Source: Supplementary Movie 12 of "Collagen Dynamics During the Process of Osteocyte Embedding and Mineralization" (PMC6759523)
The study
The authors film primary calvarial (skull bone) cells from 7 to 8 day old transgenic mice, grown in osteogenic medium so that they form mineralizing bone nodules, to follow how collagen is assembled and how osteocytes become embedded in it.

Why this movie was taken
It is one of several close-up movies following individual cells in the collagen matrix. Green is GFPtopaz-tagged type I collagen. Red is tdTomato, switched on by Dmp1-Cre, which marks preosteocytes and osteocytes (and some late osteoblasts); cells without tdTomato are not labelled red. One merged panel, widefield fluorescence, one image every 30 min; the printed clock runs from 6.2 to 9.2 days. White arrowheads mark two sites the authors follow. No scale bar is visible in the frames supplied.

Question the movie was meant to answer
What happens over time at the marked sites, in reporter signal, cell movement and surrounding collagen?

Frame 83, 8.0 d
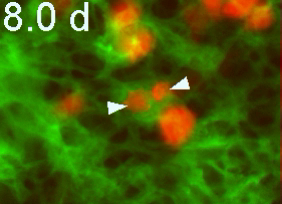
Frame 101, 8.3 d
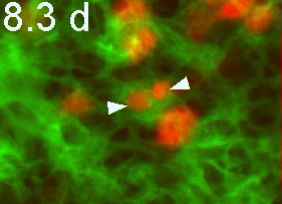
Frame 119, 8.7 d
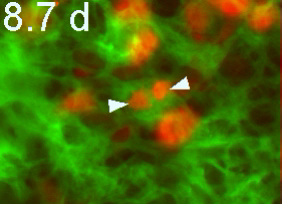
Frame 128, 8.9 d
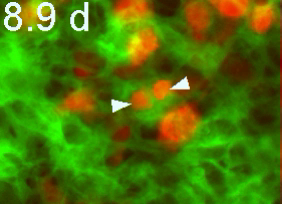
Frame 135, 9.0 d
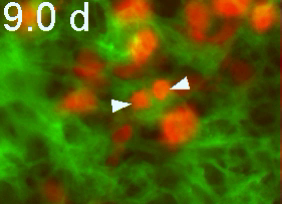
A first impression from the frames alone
Granular collagen appears to become a streak and a curved band where a positive cell keeps re-engaging it. Seen: in the early frames the patch carries a few compact, fixed bright granules. From about 7.7 d, after the cell has moved onto it, one granule looks like a short branched streak. A bright arc then runs from it along the cell's margin and persists to the end. The notes treat the patch as holding still, so this local change in form is not explained. Inference: repeated protrusion and contraction could bundle or align fibrils, or collagen could be added along the cell margin. A focus change, or the cell covering part of the patch, could give a similar look.

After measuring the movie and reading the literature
Collagen arc was there before the cell returned
The bright collagen arc that seems to form when a red cell settles on it is already present in the first frame; most of the apparent change is red signal over little-changed green collagen, apart from one spot that lengthens slightly.

What could not be tested comes first: with one merged, gamma-adjusted widefield plane, cause cannot be assigned, and everything here rests on one patch, one cell and one movie.

The first reader saw granules in a bright collagen patch become a streak and a curved band after a tdTomato-positive cell returned to it, and proposed that the cell bundles fibrils or adds collagen along its edge.

The arc is not new. In the green channel alone, frame 1 already has two bright granules joined by a bowl-shaped arc. The arc stands out in 145 of 145 frames, and in 51 of the 65 frames before the claimed start its inside contrast is at least the later mean. The measure would have detected an arc 20 grey levels stronger or weaker. The aligned patch keeps its pattern (correlation 0.93); the same type of comparison gives 0.22 where Movie 11 shows collagen assembling around a trapped cell. The red cell leaves and is back by frame 66. Late red painted over the earliest green resembles the late merge, and red changes far more than green (51.8 against 21.9, or 9.6 after removing uniform brightening). I infer that colour overlay misled the reader. At one focus in Movie 11 a cell makes the same yellow-then-green switch.

A small part of the observation survives. The right granule's aspect rises from about 1.1 to 1.3, a gain of 0.25-0.5 px in sigma, and the dip between it and the arc deepens from 29 to 44-50 levels. The left granule does not elongate. Red subtraction does not remove the elongation. I expected focus to explain it, but blurring early frames reaches only 1.18 and aspect does not follow sharpness. Both changes begin before frame 66. The aspect follows the red level (0.82) but not its frame-to-frame changes (-0.05). Cell pulling, other matrix strain or tilt remain open. It is a slightly longer spot, and no streak forms.

The patch moved 6-7 px before frame 31, with most of the upper field, which looks like tissue-level motion and precedes the claim.

The paper uses this movie for the two arrowed lacunae; Fig. 6B shows the patch already bright at 6.5 d. It reports cells distorting fibrils elsewhere (Fig. 3C, Movie 8), so even the residue would be of a known kind. Fibril bundling has been filmed at higher resolution in PMC12012225.

Conclusion: the curved band pre-exists and most of the described change is an overlay effect; bundling or deposition by this cell is not supported; one granule changes slightly for an unknown reason.

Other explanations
(1) Cell bundles or aligns fibrils into a new streak and arc. Against: arc pre-exists, left granule does not elongate, change starts before frame 66. For: aspect of the right granule follows red level at it (r 0.82), though frame-to-frame changes do not (r -0.05), and two slow trends correlate easily. New arc or streak: about 0.03. Cell as cause of the small right-granule and gap change: about 0.3, untested.
(2) Collagen added along the cell margin. For: arc peak green rises 175 to 205. Against: the whole patch brightens (median 108 to 146) and relative contrast falls. Gamma 0.5 display compresses bright values, so a modest local addition is not excluded. About 0.05.
(3) Red bleed-through or video colour coupling. Green-on-red slopes 0-0.06; 6% correction leaves contrast and aspect unchanged. About 0.05.
(4) Focus. It was my leading idea for the residue, and the test went against it: blurring the early granule up to 2 px raises aspect only to 1.18, and aspect does not follow sharpness. A tilt or height change without net blur is still possible with one plane. About 0.25 for the residue.
(5) Ordinary local matrix strain, cell-driven or not, including from unlabelled cells. About 0.4 for the residue; untested.

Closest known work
PMC6759523 (source; passages and figures opened), nearest: same cells and reporters; local fibril distortion by cells and new collagen around a trapped cell are shown at other sites. Left as new: nothing in kind; only an unexplained small lengthening of one granule. PMC12012225 (passages opened): live mNG-Col1a2 fibrils bundle, bifurcate and straighten, with bright maxima at crossings; that is what the reader proposed, at higher resolution in another system. PMC10716128 and PMC11776286 (search abstracts only): fibril bundling and the osteocyte network; cell contraction bundling collagen gels.

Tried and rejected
Could not be run: z-stacks, second-harmonic imaging, photobleaching, blebbistatin, raw unmerged or ungamma'd stacks. Measurements against my reading: right-granule aspect rises and correlates with red level (0.82); the gap to the arc deepens; arc and patch green rise; the focus explanation failed its test; foci in Movies 11 and 13 are less stable (0.76-0.84). Weak tests not relied on: correlation with an injected 20-level arc only drops 0.907 to 0.872; cell-poor control areas were not locally aligned. Shape fit is moderately sensitive: a 6 px smear gives aspect 1.29. Correction to my first version: the granule's gain is about 0.25-0.5 px in sigma, not one pixel, and its gap deepens from frames 41-65, not first at 75.

